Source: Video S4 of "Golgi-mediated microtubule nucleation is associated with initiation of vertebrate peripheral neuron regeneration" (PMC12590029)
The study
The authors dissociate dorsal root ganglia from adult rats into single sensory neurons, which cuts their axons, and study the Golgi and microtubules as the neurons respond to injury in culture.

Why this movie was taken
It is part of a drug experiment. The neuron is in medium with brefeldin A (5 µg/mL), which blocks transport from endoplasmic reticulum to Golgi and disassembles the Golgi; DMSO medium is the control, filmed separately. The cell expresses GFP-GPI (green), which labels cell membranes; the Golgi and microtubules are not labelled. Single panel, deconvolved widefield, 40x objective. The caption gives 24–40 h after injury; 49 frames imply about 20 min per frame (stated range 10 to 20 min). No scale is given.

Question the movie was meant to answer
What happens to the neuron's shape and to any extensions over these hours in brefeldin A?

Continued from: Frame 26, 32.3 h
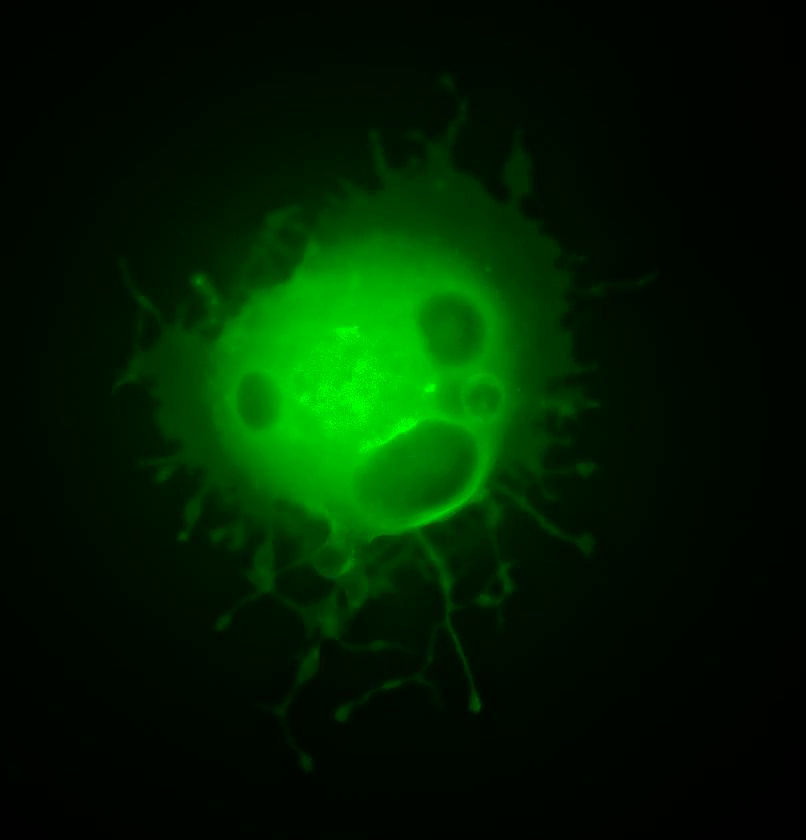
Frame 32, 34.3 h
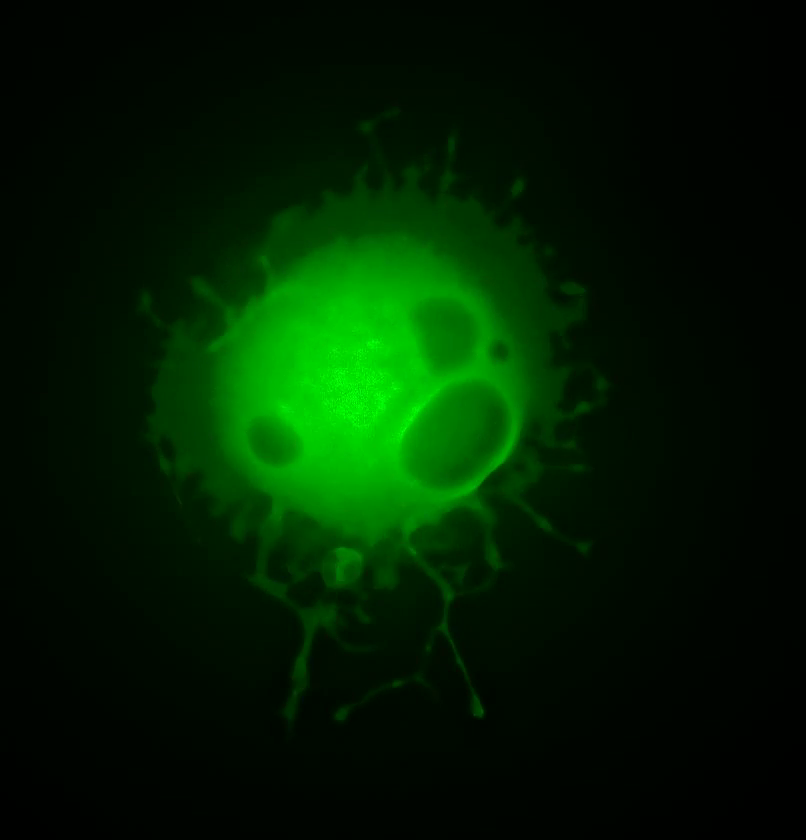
The neuron turns its contents again within a broad lamella and anchored strands. The largest compartment advances about 30° and the small one opposite 10–20° the same way round, mostly after 33.0 h, while the one on the apical flank hardly moves, so they are not locked together as a rigid body. The tip of the central basal strand and its side branch stay put. Motion shared by compartments on opposite sides suggests a common cytoplasm turned by cortical actomyosin or uneven lamellar pull, and makes independently moving glia less likely. Carriage of attached cells is still possible.

The lamella becomes more even, with short teeth around its margin, and the flank strands shorten or are lost. At the apex, one strand gains a small branched tip, while another loses reach. The central strand stops lengthening and keeps its end bulb. The left basal process thins at its tip and then withdraws, so that adhesion was not permanent. Retraction thus outweighs extension, with no axon-like shaft.

Of the paired small rings, the fainter disappears by 33.3 h and the other dwindles to a spot, favouring continued shrinkage over division. The basal bulb persists as a rimmed sphere with uneven label, apparently separate from the soma by 34.3 h, although a thin neck could be missed.

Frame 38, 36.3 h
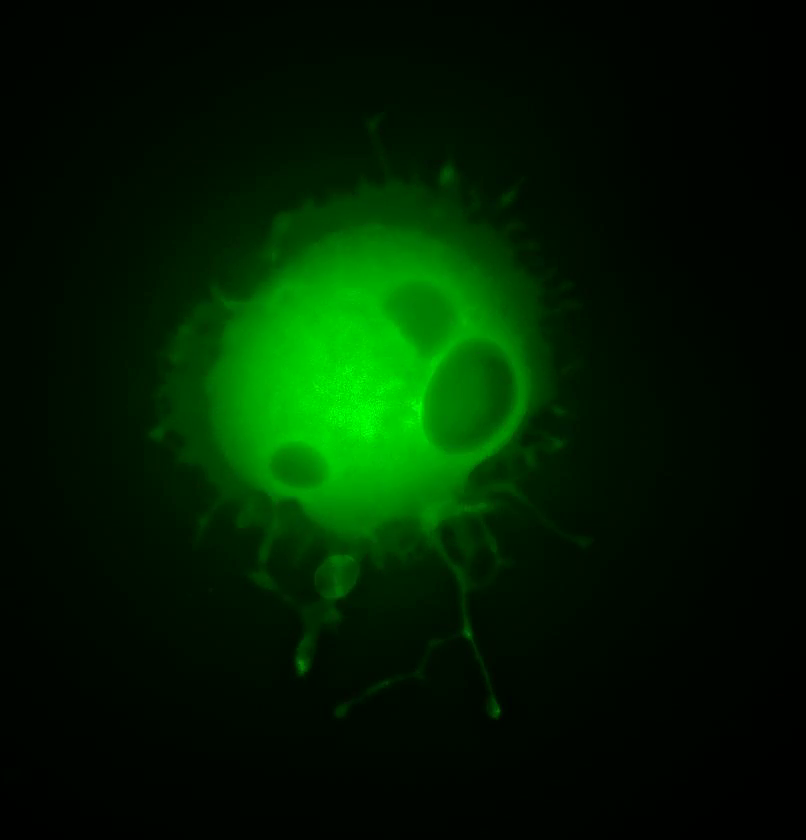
The neuron keeps withdrawing its outgrowth while its soma contents turn within anchored strands. The three large compartments all advance in the same direction by roughly 15–20° in two hours and keep separate boundaries. The root of the central basal strand shifts the same way by less than 10°, while its left side branch stays put. The soma surface may therefore be dragged along in part, but the contents turn more than the surface does. Actomyosin flow beneath the cortex, or uneven pull on lamella and anchored strands, could drive this.

The central strand's end bulb edges sideways without clear elongation, perhaps dragged by tension. The left basal process retracts mostly by 35.0 h, then stalls with a compact, bright end bulb. At the apex, one strand loses its side branch and another shortens to a pad; the lamella also narrows on the flank beside the large compartments. No axon-like shaft forms.

The smallest compartment fades by about 35.7 h, through shrinkage or loss of focus. The detached-looking basal bulb persists without spreading, fitting a sealed-off membrane remnant.

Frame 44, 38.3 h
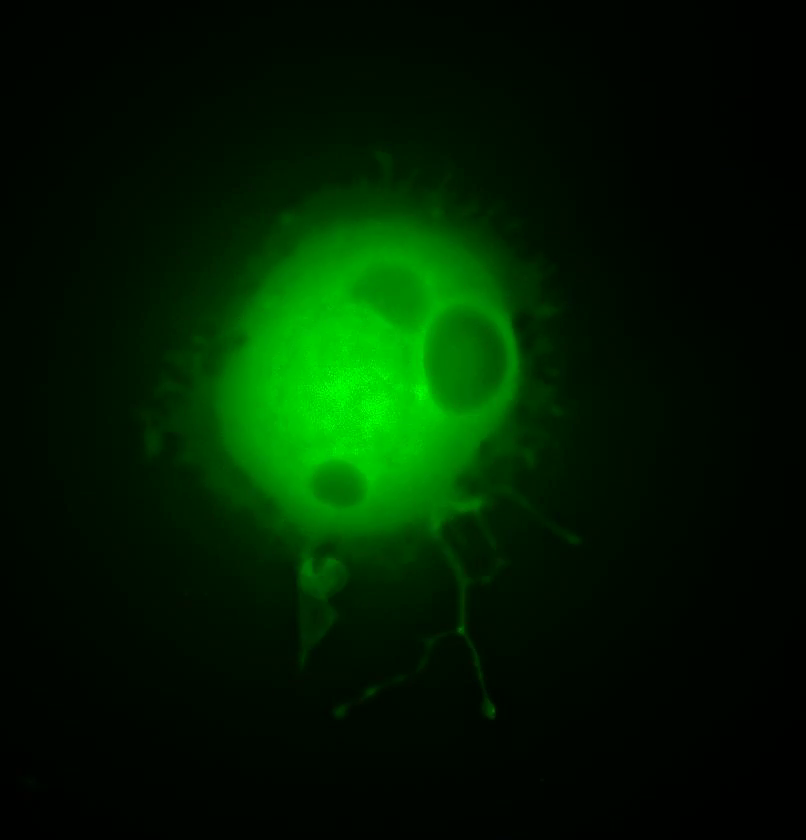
The neuron keeps turning its contents while drawing in more of its outgrowth, and it still builds no axon. The apical and small basal compartments advance another 20–25° in the same direction and the largest about 15°, but the root of the central basal strand barely moves and its tips hold. The surface at this root is therefore not turning with the interior, so cytoplasm sliding beneath an anchored cortex, probably driven by actomyosin flow, fits best. The largest compartment shrinks slightly, perhaps by slow volume loss.

The apical strands shorten and a nearby pad disappears, mostly by 38.3 h, as the lamella becomes thinner and fainter. Rounding away from the substrate or a focus shift could exaggerate this. At the base, the left process loses its end bulb and leaves a thin, triangular web. A strand links the soma to the neighbouring bulb from 37.3 h, and the bulb then collapses to a notched shape by 38.3 h. It was therefore probably still connected or became tethered, rather than an inert sealed remnant.

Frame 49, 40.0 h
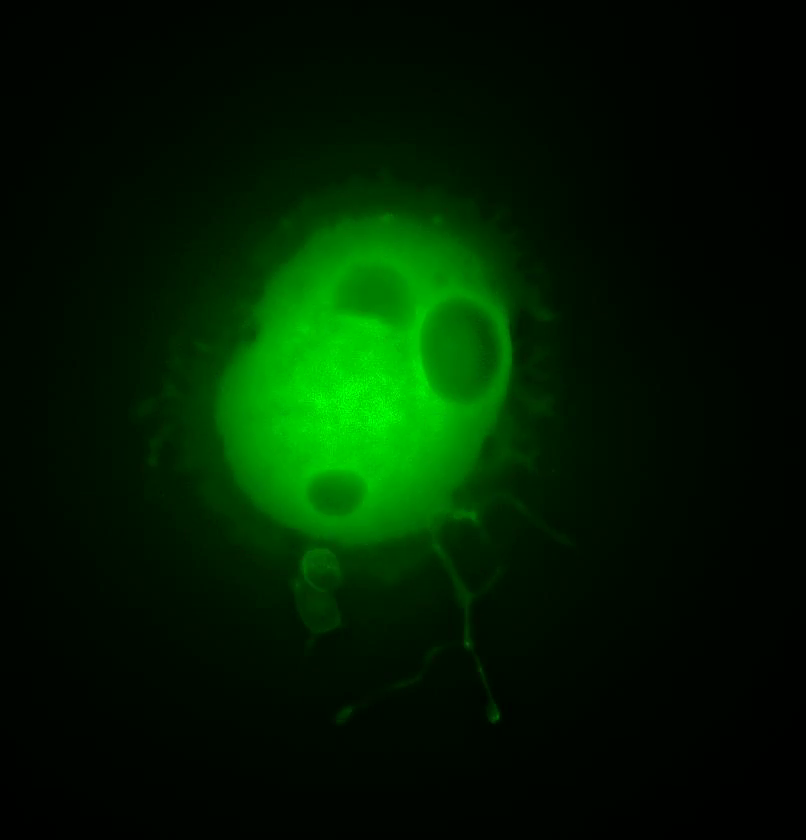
The neuron ends the movie without an axon, still contracting, and the turning of its contents slows. The apical and largest compartments advance only about 10° in the same direction, while the small basal one barely moves, so the drift is losing coherence. From about 39.0 h, the soma's flank beside the apical compartment draws in to a concave waist and the soma elongates. Local actomyosin contraction at the cortex could do this, as could loss of volume or support there.

The lamella recedes further and loses its last apical spike, while the central basal strand and its side branch stay anchored without growing. The neighbouring bulb stays crumpled until 39.7 h, then re-rounds within 20 minutes as the web below it compacts into a small sac. Refilling through a tether or osmotic swelling would fit, again arguing against an inert remnant.

Over 16 hours in brefeldin A, this neuron kept remodelling its membrane but consolidated no lasting axon-like shaft. Comparison with DMSO could tie that failure to the drug, but not to blocked secretion alone, because disassembling the Golgi also removes a site of microtubule nucleation.

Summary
An injured sensory neuron regrows by coupling actin protrusion, adhesion and microtubule support to a supply of new membrane. The Golgi normally delivers that membrane and also nucleates microtubules [PMC4639703], so brefeldin A can remove both. At 24.0 h the neuron has thin, spiky lamellae and several large dim compartments in its soma outline. By 25–26.3 h it tears the lamellae into strands and anchored pads, and its apical extension reaches farthest from the soma. That extension stalls by 27.0 h, slides back into a spindle by 28.0 h and is a stub by 30.3 h, probably because contraction outpaced tip protrusion. Membrane then respreads as a broad, short-toothed lamella, most even around 34.3 h, and retraction outweighs extension. The soma's contents turn one way from 24.0 to about 29.3 h, pause, and turn the same way again from about 33 h. The membrane label at the soma's edge weakens relative to its interior, mostly by 28 h. That is what missing delivery of new GFP-GPI would produce, and two companion neurons do not show it, but a change of focus could contribute. By 40.0 h the neuron has a concave flank, faint residual lamella and a thin basal strand.

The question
The neuron does not become inert in brefeldin A. It makes many short, multipolar extensions, most of them transient, and ends without an axon-like shaft. The best candidate (26.3 h) fails by 28.0–30.3 h; lamella replaces most strands by 34.3 h and has receded by 40.0 h, though focus may exaggerate that fading, and brightness is evened out between frames. The basal fork of 26.3 h nearly loses its stem by 29.3 h. The stem then regrows past it until about 32.3 h and stalls as a thin strand with an end bulb. For shape and extensions in this cell, the answer is clear. An untreated neuron of the same study, filmed from 24 h, has no process at 33 h but an axon with growth cones by about 35 h, and a branched one by 40 h. That makes a drug effect plausible, yet it is one cell against one. Nor does it tell lost secretion from lost microtubules: in the study's comet movie, growing microtubule ends become sparser within 10–30 minutes of brefeldin A.

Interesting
1. The largest compartment travels roughly 170° around the soma in 16 hours, and its companions follow by smaller angles, while the basal strands stay near their places. The motion pauses, with some backward slip, from about 29.3 to 32.7 h. Actomyosin-driven sliding of cytoplasm beneath an anchored cortex could explain this. The turning is well supported; its mechanism is a guess. Label nucleus, actin and cortex, then add blebbistatin or nocodazole.

2. Some compartments collapse quickly: the apical one by 27.3 h, leaving folded membrane, and a basal one in steps from 29.3 h. They could be vacuoles or blisters losing fluid; attached glia are less likely and one could be the nucleus. A companion neuron that later grows a large axon starts with similar rimmed bulges, so they need not be a drug effect. I am moderately sure of the volume loss. Use a fluid-phase dye, nuclear and glial markers, and z-stacks.

3. The central basal strand grows about a quarter of a soma width between 29.3 and 32.3 h, after hours in the drug, then holds for almost eight hours without elongating. It could be a stalled neurite lacking membrane or microtubules, or a retraction fibre re-invaded by membrane. Its growth and persistence are clear; its identity is not. Label microtubules and paxillin, then wash out brefeldin A to see whether it regrows.

